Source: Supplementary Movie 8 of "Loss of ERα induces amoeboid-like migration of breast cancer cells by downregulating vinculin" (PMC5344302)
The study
The authors change the levels of ERα or of vinculin, a focal adhesion protein, in human breast cancer cell lines and test what this does to cell shape, movement and invasion in culture and in mice.

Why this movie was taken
It is one of a set of example movies used to sort MCF-7 cells in a 3D matrix into classes of edge behaviour, comparing control cells with cells in which the vinculin gene was deleted by CRISPR/Cas9. Which of the two this cell is, is not stated. Cells are embedded in Matrigel, with serum-containing Matrigel as chemoattractant to the right of the observation point. Imaging is label-free phase holography (HoloMonitor M4, 40x objective): there is no fluorescent marker, and grey level broadly follows optical thickness. Single panel. The methods give one frame every 2 min, over 4 h, played at 15 frames per second; no clock is printed. Scale bar 44.3 µm, with ticks about 11.1 µm apart.

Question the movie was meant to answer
How do the outline and position of a single cell in the 3D matrix behave over time, and if protrusions form, what are their size, shape and lifetime?

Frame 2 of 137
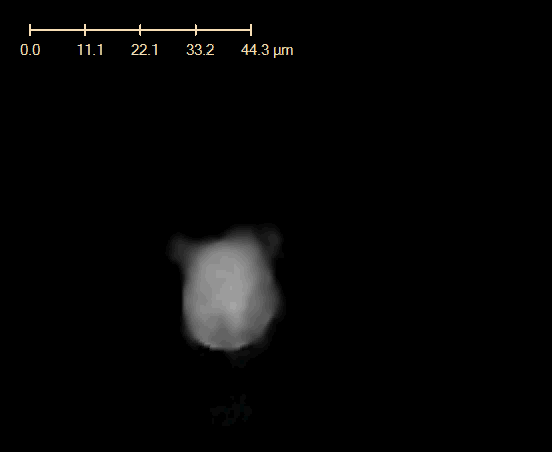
This is a single MCF-7 breast cancer cell, an epithelial line that normally keeps tight cell-cell contacts, here isolated in Matrigel, a laminin- and collagen IV-rich gel. To move, such a cell must deform its edge and pull on the matrix. Actin polymerisation can push out lamellipodia or pseudopods, while actomyosin pressure can detach membrane from the cortex and inflate short-lived blebs. Vinculin links integrin-talin adhesions to actin, so it helps decide whether a protrusion is anchored and bears traction or slips back. The experiment probes this balance through edge behaviour, with serum as a directional cue; whether this cell has vinculin is not stated.

Between the first two frames the whole cell shifts about 7 µm toward the serum. Such a jump in 2 min, with no front leading it, is more likely settling of the gel or stage than migration.

The cell now sits compact, about 19 by 24 µm, its optically thick centre probably holding the nucleus and most of the cytoplasm. Its edge is already active: two blunt, thin lobes a few micrometres across project from the corners of one end, with a fainter extension at the opposite end. No single leading edge points toward the serum, so the cell looks unpolarised. The lobes would suit blebs or small pseudopods. Blebs typically expand for 10-30 s and retract over 1-2 min [PMC4632591], near the 2-min sampling interval, so persistence over several frames would favour actin-driven, possibly adhesive protrusions.

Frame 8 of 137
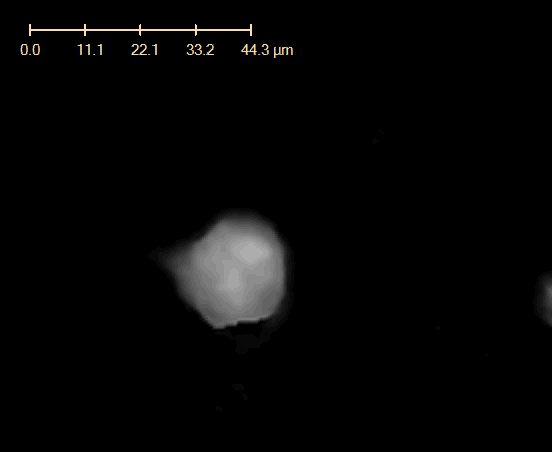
The cell withdraws its first protrusions quickly and later tries different sites, without settling on a front. Both lobes have largely collapsed one frame (2 min) after they were seen, and the cell rounds up to about 20-22 µm. This lifetime suits blebs, or pseudopods that never gained a firm hold on the matrix; cortical actomyosin tension probably pulled the edge back in. A narrow point about 4 µm long then drops from the lower margin and shrinks within one frame, after which the cell keeps only small bumps that change from frame to frame.

In the last 2 min the cell extends a tapered protrusion on the side facing away from the serum. It is broad at its base, about 8 µm long from base to tip, and stands about 4 µm beyond the rounded outline. It was absent one frame earlier. In the same interval the whole body shifts about 3 µm across the serum direction, at right angles to the cone, so the cone looks pushed out rather than left behind as a trailing tail. Its conical shape suits an actin-driven pseudopod better than a spherical bleb, but whether integrins anchor it depends on whether it persists. Nearly all of the cell's 4 µm displacement so far comes from that one step, with little bias toward serum, and gel or stage movement could produce it.

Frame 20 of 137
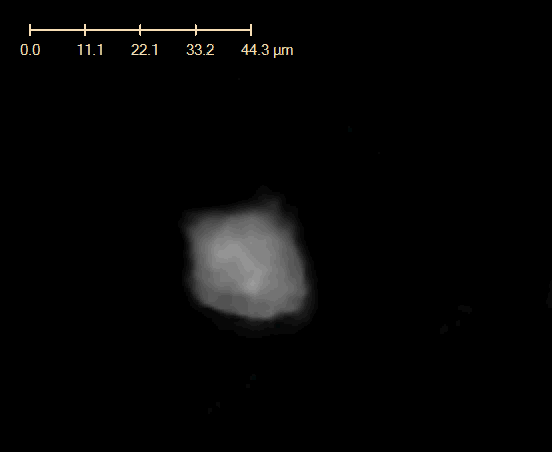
The cell keeps probing the matrix without committing to a front. It withdrew the tapered protrusion facing away from the serum to a trace within 2 min, so any integrin hold there was too weak or brief to stabilise it. A new cone about 4-5 µm long then rose at the upper end and was still there 4 min later, joined by a point at the upper corner away from serum that grew briefly into a lobe. Both had subsided as a short cone emerged at the opposite end, which was lost in its turn within 2 min. A wedge toward the serum and, later, a slender spike about 4 µm long at the lower corner away from serum were equally brief. The cell now has two pointed corners and a thin opposite margin.

Pointed shapes suit local actin pushing, with actomyosin tension probably pulling each site back, though blebs distorted by the gel remain possible. The cell looks somewhat broader and optically thinner, which may mean slight flattening or redistributed cytoplasm. Its centre has shifted about 3 µm in 24 min, mostly toward the serum, but by gradual drift that no protrusion leads. Weak adhesion would explain this activity without traction, but so would gel confinement or unpolarised signalling; it does not reveal vinculin status.

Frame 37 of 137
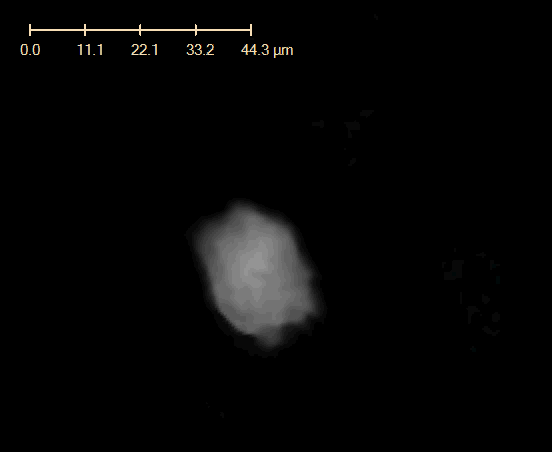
The cell still cycles between pushing out and pulling in, but its body is now more elongated. Early in this interval it throws out the longest thin protrusion so far, a slender, bead-like process about 7-9 µm long on the side away from serum. It was only a small corner 2 min before and is gone 2 min later, so it found no lasting hold; a lower cone about 4 µm long beside it lasts at least 2 min. Its slender form favours actin pushing over a simple bleb, although a bleb pinched by the gel could look similar.

The cell then draws in to about 22-23 µm across and, over the next 6 min, spreads a broad, thin lobe from its lower, serum-side corner. Four minutes later only a narrow point remains there, which fades as a cone rises at the opposite end. That cone has since blunted, and small bumps roughen the lower and serum-side edges. The lobe lasted at least 4 min and shrank to a tapered remnant, which favours an actin-driven pseudopod, perhaps briefly held by the matrix.

The cell is now about 28 by 21 µm, its long axis lying mostly across the serum direction. Its centre has moved only about 3 µm in 34 min, so productive traction remains unproven. Optical thickness has risen and fallen since, so the earlier flattening was not a lasting change.

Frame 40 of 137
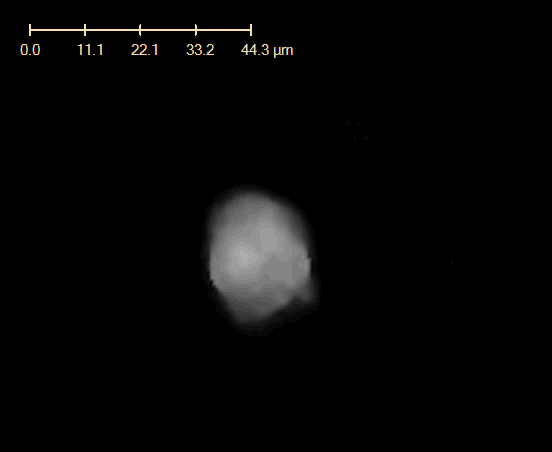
The cell contracts and re-extends within 6 min, while one small protrusion outlasts the rounding of the body. It first squares off at its upper end as the roughened lower, serum-side corner grows into a blunt lobe a few micrometres long beside a thin lower margin. Two minutes later the cell has drawn in to about 23 µm across and become optically thicker, as expected if actomyosin contraction gathers its contents. It then lengthens again to about 26 by 21 µm, with a smooth upper end and a new broad, thin bulge below.

The serum-side lobe shrinks to a small point but stays at the same corner for at least 4 min. This suggests a locally sustained actin-rich site, perhaps weakly held by the matrix, rather than one simple bleb; repeated blebbing there is possible. Two thick regions appear and shift, probably from internal rearrangement or rotation. The body moves about 3 µm in these 6 min, but upward, across the serum direction and away from the point. The point is therefore not pulling the body, and there is still no evidence of effective traction.

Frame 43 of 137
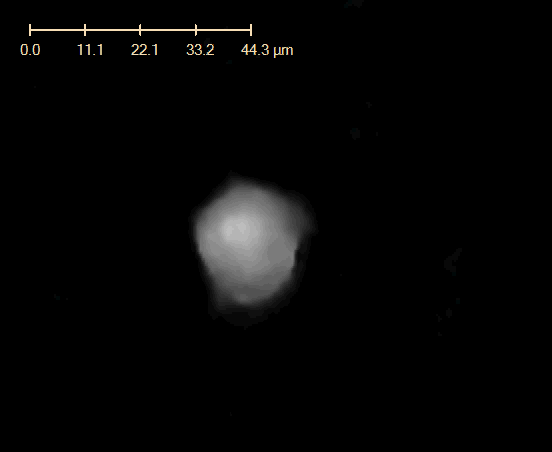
The cell drops its last favoured site and shifts its contents toward the opposite end, so the small serum-side point did not become a front. That point first broadens into a blunt corner, then flattens, and is gone by 6 min, which suggests any integrin hold there was brief. Meanwhile the body squares off with several corners, and a narrow protrusion about 3-4 µm long appears below. It is lost within one 2-min frame, leaving only a thin margin, so it could be a bleb or an unanchored pseudopod.

In the last 2 min the thickest region moves about 4 µm toward the upper end and becomes optically thicker, the lower body narrows, and a thin lobe spreads from the upper, serum-side corner. About half of that movement is the whole outline shifting with it, so the contents move only about 2 µm within the cell. Actomyosin contraction below, squeezing cytoplasm and perhaps the nucleus upward, would explain the gathering, though rotation could contribute. Over the 6 min the outline shifts about 3 µm, mostly across the serum direction and slightly away from it. Whether this is net movement depends on whether the upper end holds.

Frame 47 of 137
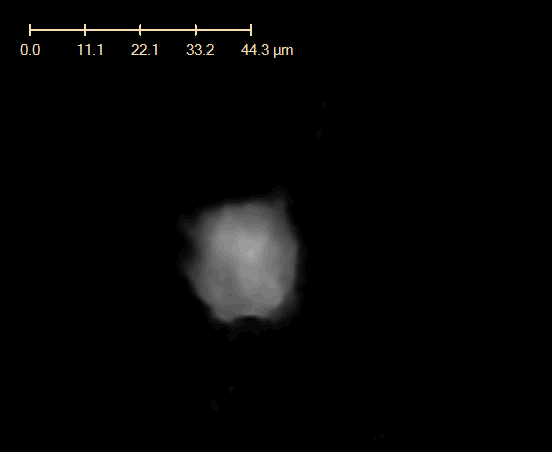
The cell does not hold its upper end, so the previous shift was not net migration. Within 2 min the thick upper region spreads out and becomes optically thinner, consistent with contraction relaxing or the contents rotating. The upper, serum-side lobe shrinks to a point about 2-3 µm long and is gone 2 min later. A small upper point lasts at least 4 min before that end rounds, then flattens and draws back about 4 µm, returning the body roughly to where it was.

Meanwhile the cell pushes out a corner away from the serum. It narrows into a short lobe but stays near the same site for at least 4 min, suggesting sustained local actin growth, perhaps with weak matrix contact. A broad lower, serum-side lobe reaches about 5 µm but collapses within 2 min of its greatest extent, leaving a notched margin. This could be a bleb or an unanchored pseudopod. Competing protrusions with no lasting front suggest that polarity is still unstable.

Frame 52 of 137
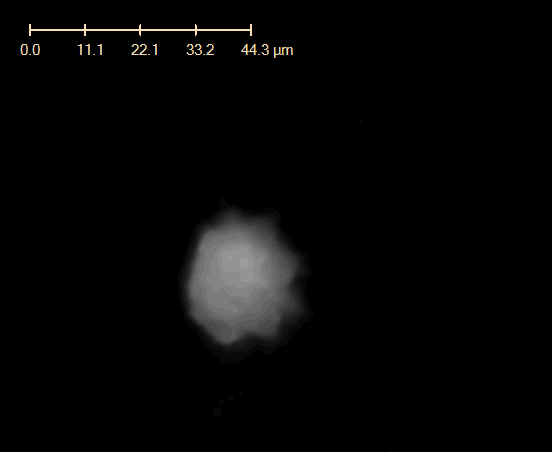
The cell moves its edge activity from one side to another without keeping a front, while its body drifts about 4 µm across the serum direction. The corner facing away from serum, which had looked locally sustained, blunts within 2 min and is gone by 4 min, so any matrix hold there failed. The serum-side margin meanwhile bulges and sharpens into a cone about 4 µm long, which is lost in the next 2 min as a thin upper protrusion and a lower, serum-side point appear. The upper one vanishes within 2 min; the lower point persists, blunted, for at least 2 min.

Thin projections then briefly return away from serum before that side smooths and several lobes, each 2-3 µm, scallop the serum-side margin. This switching suits competing actin-rich sites or repeated blebs, perhaps with shifting cortical tension; cell rotation could also move them around the outline. Serum-side activity may reflect the cue, but the sideways drift gives no sign that these lobes pull the body toward it.

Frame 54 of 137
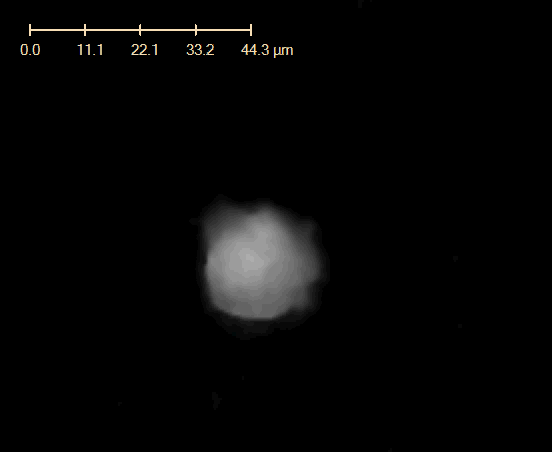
The cell shifts its whole body about 5 µm in 4 min, partly toward the serum, the first clear step that way since the serum-side lobes appeared. Those lobes do not act as lasting anchors: within 2 min they give way to a single blunt wedge. The opposite margin straightens and draws in, and the lower end pulls up, leaving a thin lobe at the corner away from serum that is gone 2 min later. The lower end is then smooth and round.

Because the rear withdraws about as far as the serum-side margin advances, the body has moved rather than only stretched. Actomyosin contraction at the rear, pushing cytoplasm forward, would explain this, with or without brief traction at the wedge; rotation or drift of the gel could also contribute. The wedge has already broadened into a rounded edge with small thin bulges, while a thin shelf persists at the upper corner away from serum. Polarity is therefore not yet secure, and the step counts as migration only if it holds.

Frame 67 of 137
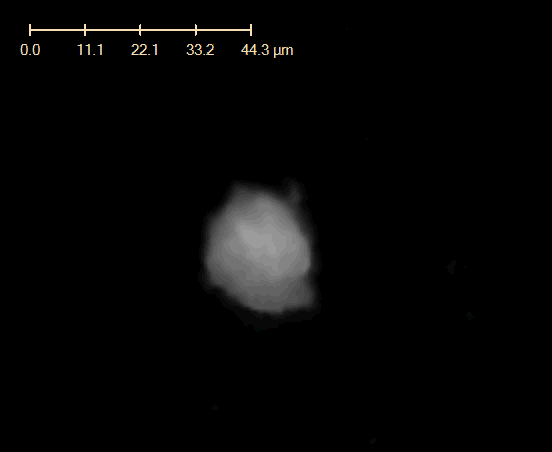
The cell does not build on its step toward the serum. Over 26 min its side away from serum stays almost in place and its serum-side margin draws back about 1-2 µm, while the body creeps roughly 2 µm across the cue. The step is therefore mostly kept but not continued, and no stable front has formed.

The shelf at the upper corner is lost within 4 min. The lower end then sharpens into a point that blunts but lasts at least 4 min, and a short spike appears at the lower, serum-side corner for one frame. The cell next pushes a broad-based cone straight toward the serum, the most cue-directed protrusion of this interval, yet it is gone 2 min later. A thin cone then grows on the opposite side, away from serum, facing a wedge at the lower, serum-side corner; it too is gone within 2 min. The cell lengthens to about 29 by 21 µm and spreads thin lobes below, then shortens again. Competing actin-driven pseudopods pulled back by actomyosin tension would explain this.

The serum-side wedge fades and later returns at a similar corner, suggesting a reused protrusion site, though rotation could mimic that. A thin, rounded knob at the upper, serum-side edge, present for at least 2 min, could be a bleb.

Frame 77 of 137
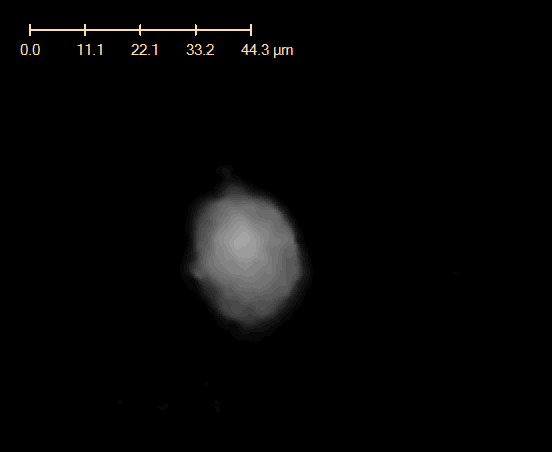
The cell swings farther toward the serum for a single frame, then gives that back and more: over 20 min its body ends about 3 µm farther from the cue. The earlier step now looks like wandering rather than directed migration. The swing, about 3 µm out and mostly back by the next frame with the whole outline moving together, fits gel or stage movement better than traction.

The upper knob is gone within 4 min, fitting a bleb or an unanchored pseudopod. The reused serum-side wedge sharpens into a point beside a thin lower lobe, but the point is lost 2 min later as the upper end rounds. A thin lower cone about 4 µm long follows and lasts at least 2 min. The cell is then elongated obliquely, about 28 µm long, with thin lobes along its serum-side flank, and rounds up again within 4 min, probably through actomyosin contraction.

A corner away from serum shrinks to a small point that lasts at least 4 min, perhaps weakly held. Meanwhile the serum-side margin smooths and a narrow, thin-tipped protrusion about 5 µm long rises at the upper end, absent 4 min earlier. Its slender shape favours actin pushing over a simple bleb. No site, even a repeatedly used one, becomes a front.

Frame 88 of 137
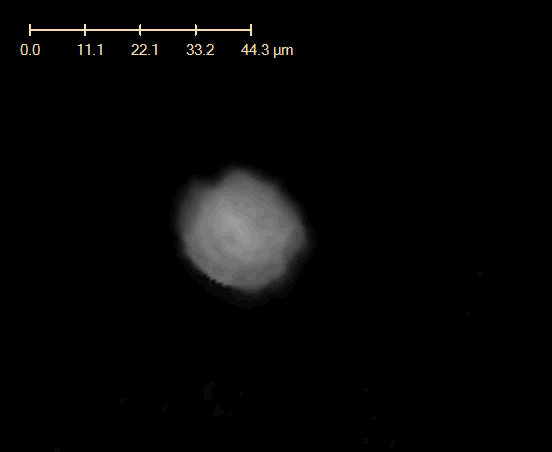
The cell again gives up its protrusions, then steps about 4 µm across the serum direction. Its slender upper protrusion and the small point away from serum are gone within 4 min, so neither was a lasting anchor. The lower, serum-side corner then fills with optically thicker material for a few minutes, probably displaced cytoplasm. Opposite it, a corner grows away from serum, blunts, thins to a point and broadens, staying near one site for about 8 min, which favours an actin-driven pseudopod over a single bleb, although repeated protrusion could look similar.

The margin between these two corners straightens, as a cortex under actomyosin tension can when held at its ends; its abrupt edge may be partly a phase-reconstruction artefact. Within the next 4 min both corners are lost, the cell rounds to about 25 µm, and its lower and upper ends shift together. Release of weak holds followed by contraction could move the body this way, as could rotation or gel drift. Small bumps now ring the upper and serum-side edges, with no dominant front.

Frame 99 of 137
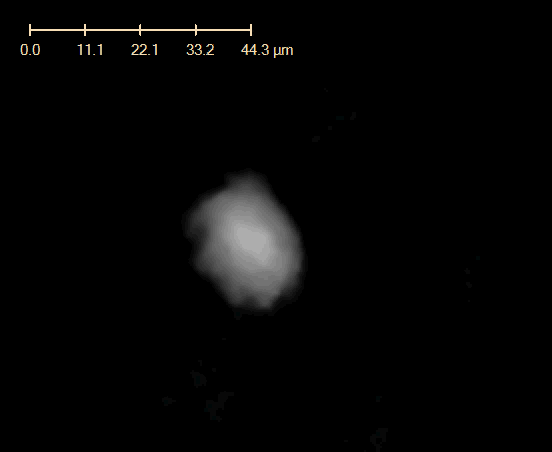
The cell tightens its body and keeps probing, and one edge site now lasts longer than most before it. Within 4 min its mean diameter falls from about 25 to 23 µm, while a thin knob rises on the side away from serum and a point at the upper end. The knob is gone 2 min later and the point fades within 4 min. Contraction could have squeezed out the knob as a bleb.

A corner at the upper end, away from serum, then sprouts a thin, round-tipped protrusion about 5 µm long within 2 min. It is gone by the next frame, a smaller point reappears at the same corner 2 min after that, and then this too is lost. So the site fired twice rather than one protrusion tapering away, and its round tip fits a bleb or an unanchored pseudopod. A serum-side wedge and a later rounded lobe are equally transient.

By contrast, a blunt upper protrusion stays near the same site for about 8 min, suggesting sustained actin growth or a weak matrix hold, although repeated protrusion could look similar. Corners on the side away from serum also recur, but at changing heights along that flank. The cell ends narrower and optically thicker at its centre, its body about 3 µm lower, across the cue. The upper site, which lies at the opposite end from this shift, shows no traction.

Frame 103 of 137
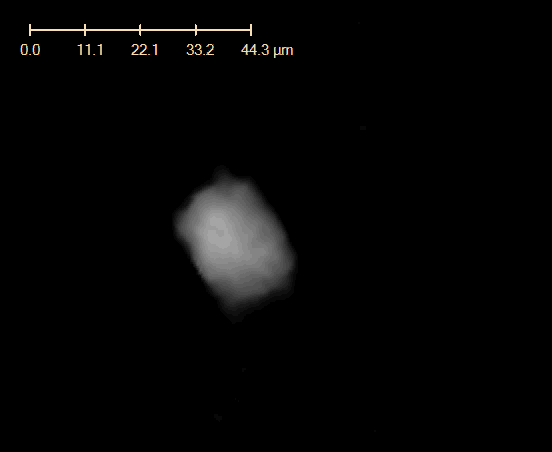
The cell briefly keeps two edge sites in place while its body changes shape around them, the best hint so far of weak holds on the matrix. Its side away from serum reduces to a thin point near the upper corner, its upper protrusion breaks into small knobs, and it rounds to about 24 µm and becomes optically thinner. Next it contracts sideways to about 19 µm wide and 28 µm long. As its serum-side flank draws in, the lower corner there remains as a spike about 4-5 µm long, its tip within about 1 µm of where that corner lay in the two frames before. That suits a retraction tail under tension at an integrin-held point better than fresh outgrowth, although actin pushing could look similar.

The spike is gone 2 min later, and the thickest region has moved about 3 µm away from serum. About a third of that is the whole cell shifting; release followed by contraction could explain the rest, as could rotation. The lower cone keeps nearly the same tip position for at least 6 min. Net drift is only about 2 µm, away from the cue, so these probable holds do not produce directed migration.

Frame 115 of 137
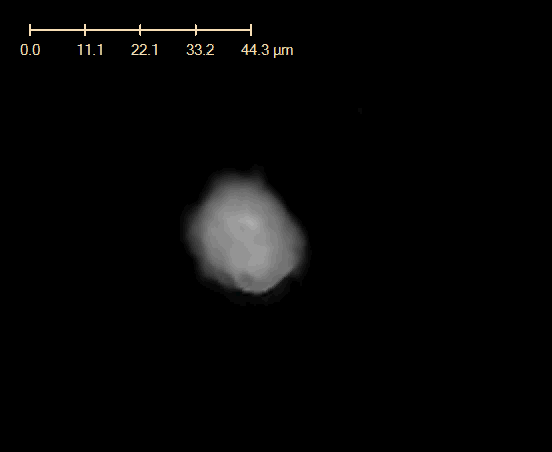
The cell keeps one upper site for unusually long while it gives up the rest of its edge. Its lower cone, a probable hold before, is lost within 4 min, leaving only a thin fringe along the lower margin, and a small spike at the lower, serum-side corner is equally brief. Two corners about 3 µm long then project from the upper and lower ends of the side away from serum, stretching that flank between them, and both are gone 2 min later. The upper tip, however, stays within about 2 µm of the same place for about 16 min, as that end changes from a small thin projection to a broad lobe and then a tapered apex. This suggests sustained actin growth or a weak integrin hold, although repeated protrusion could look similar.

The apex is lost and regained as the body broadens into a teardrop and its thick regions shift, then rounds as the cell draws in to about 23-24 µm, probably through actomyosin contraction. A new small point now rises nearby. The lower end has retracted about 2-3 µm while the upper end stays put, the best match yet for pulling on a hold, but loss of the lower cone and simple contraction would also fit. The body has shifted only about 2 µm towards serum, roughly cancelling its last drift away.

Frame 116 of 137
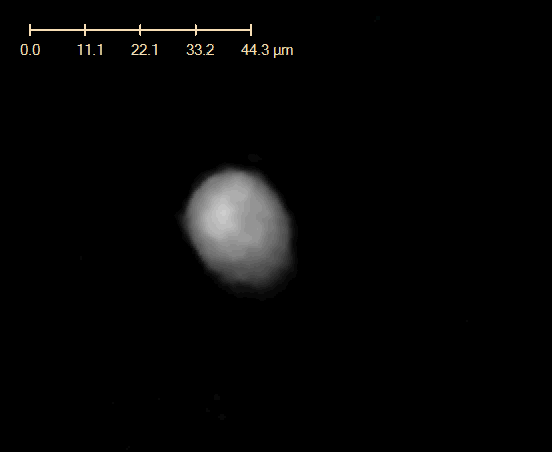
The cell loses its edge irregularities within 2 min and contracts into a smooth oval of about 25 by 20 µm. The small upper point retracts, leaving only a faint isolated spot beyond it, which may be a thin remnant or noise. That end is now a smooth dome with no distinct tip, so the unusually long-lived upper site has not matured into a visible anchor or front.

The serum-side flank draws in about 2 µm while the opposite flank stays almost in place with only a tiny point. The thickest region becomes optically thicker and lies about 5 µm farther from serum, while the lower end thins. Uneven actomyosin contraction, squeezing cytoplasm and perhaps the nucleus toward the upper side away from serum, would explain this, as would rotation of the cell. The body's centre shifts only about 2 µm, upward and away from serum, again undoing its small drift toward the cue.

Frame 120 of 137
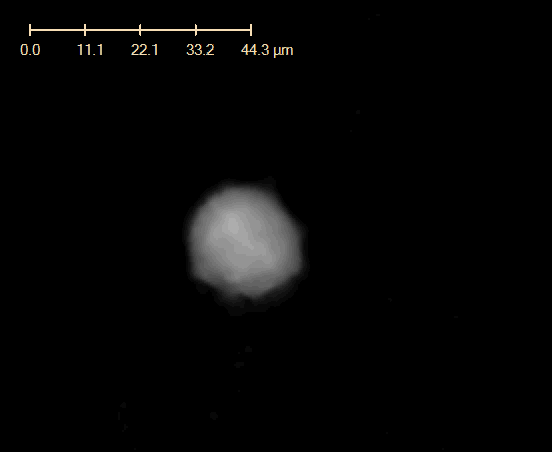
The cell relaxes from its contraction and moves its edge activity to the lower half. Within 2 min the thick region spreads out and becomes optically thinner as the body broadens to about 23 µm, so the recent gathering of its contents was brief. The tiny point away from serum swells into a thin lobe about 3 µm long, narrows, blunts again, and is gone by 8 min. Its return near one site suggests a reused actin-rich patch or repeated blebbing at a weak spot in the cortex. A rounded knob about 3 µm wide below is lost within 2 min, fitting a bleb. The lower margin now carries two blunt corners with a thin lobe between.

In the last 4 min the whole cell moves about 4 µm, obliquely downward and toward the serum: its upper margin and its side away from serum withdraw about 3 µm while the lower and serum-side margins advance about 2 µm. Its size hardly changes and no protrusion leads the move, so gel or stage drift is as plausible as traction. The upper end moves with the rest rather than staying behind, so it shows no sign of being held. No front has formed.

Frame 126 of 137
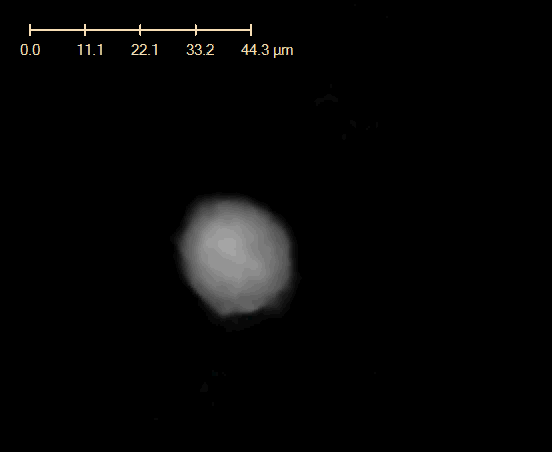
The cell keeps swapping short-lived protrusions around its lower half and the side away from serum, then shifts as a whole without a front to lead it. The lower margin swells into a blunt wedge about 3 µm long within 2 min and sinks back by the next frame. A broad, thin lobe with two points, about 3-4 µm long, then replaces it away from serum and is gone 2 min later, as a blunt knob rises at the upper corner on that side. Such lifetimes suit blebs or unanchored pseudopods.

The flank away from serum next briefly thickens above a straightened edge with a small thin bulge, probably from uneven cortical contraction displacing cytoplasm, or from rotation, before the body evens out.

Most of the net shift, about 3 µm downward and away from serum, comes in the last 2 min. Both ends move together with little change in size, so gel or stage drift is as plausible as traction.

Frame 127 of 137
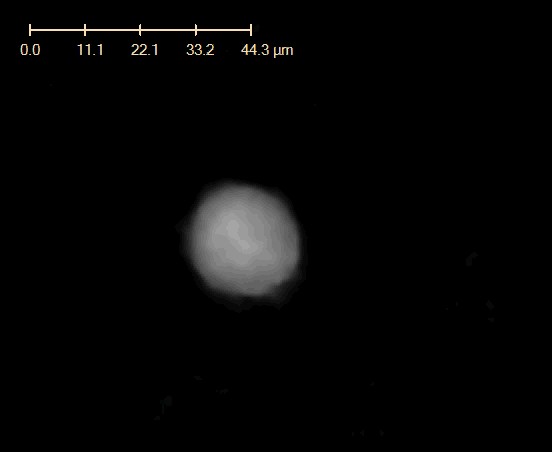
The cell returns to about where it was before its last shift, so that displacement does not count as net migration. Within 2 min its body moves about 3 µm up and slightly toward the serum, nearly the reverse of the previous step, while staying about 23 µm across. The faint point on the flank away from serum and the thin fringe below travel along with the body, rather than staying put as anchors would. Reversible gel or stage movement, or elastic recoil of the matrix, therefore explains the pair of shifts better than traction.

The cell's own change is smaller: its lower corner away from serum rounds off, probably as cortical actomyosin tension evens the edge, and a shallow notch remains on the lower, serum-side margin. The thickest region stretches into two small peaks, suggesting modest internal rearrangement or rotation. No new protrusion or front appears.

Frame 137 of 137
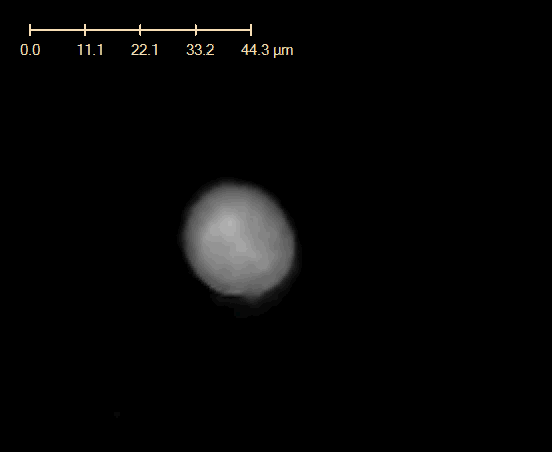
The cell ends the movie with a quieter edge, as a smooth oval of about 22 by 24 µm with no front, and its outline is now only about half as irregular as before. Its point on the side away from serum fades within 4 min, returning only as a trace. A low bump then appears on the upper, serum-side edge, and a small point at the upper end blunts over several minutes before the end rounds off. These features are only 1-2 µm, so cortical actomyosin tension probably outweighs local actin pushing.

A thin fringe along the lower margin changes outline but is present throughout these 20 min. A similar faint margin has bordered the lower side for much of the movie and travels with the cell. It could be a repeatedly renewed actin-rich sheet, but poor phase reconstruction at that abrupt edge is at least as likely. It does not pull the body along: the cell wavers by about 2 µm and finishes only about 1 µm farther from serum.

The two thick peaks largely keep their orientation, arguing against marked rotation now. The movie shows continual probing by mostly brief protrusions, without sustained directed migration; this alone does not reveal vinculin status.

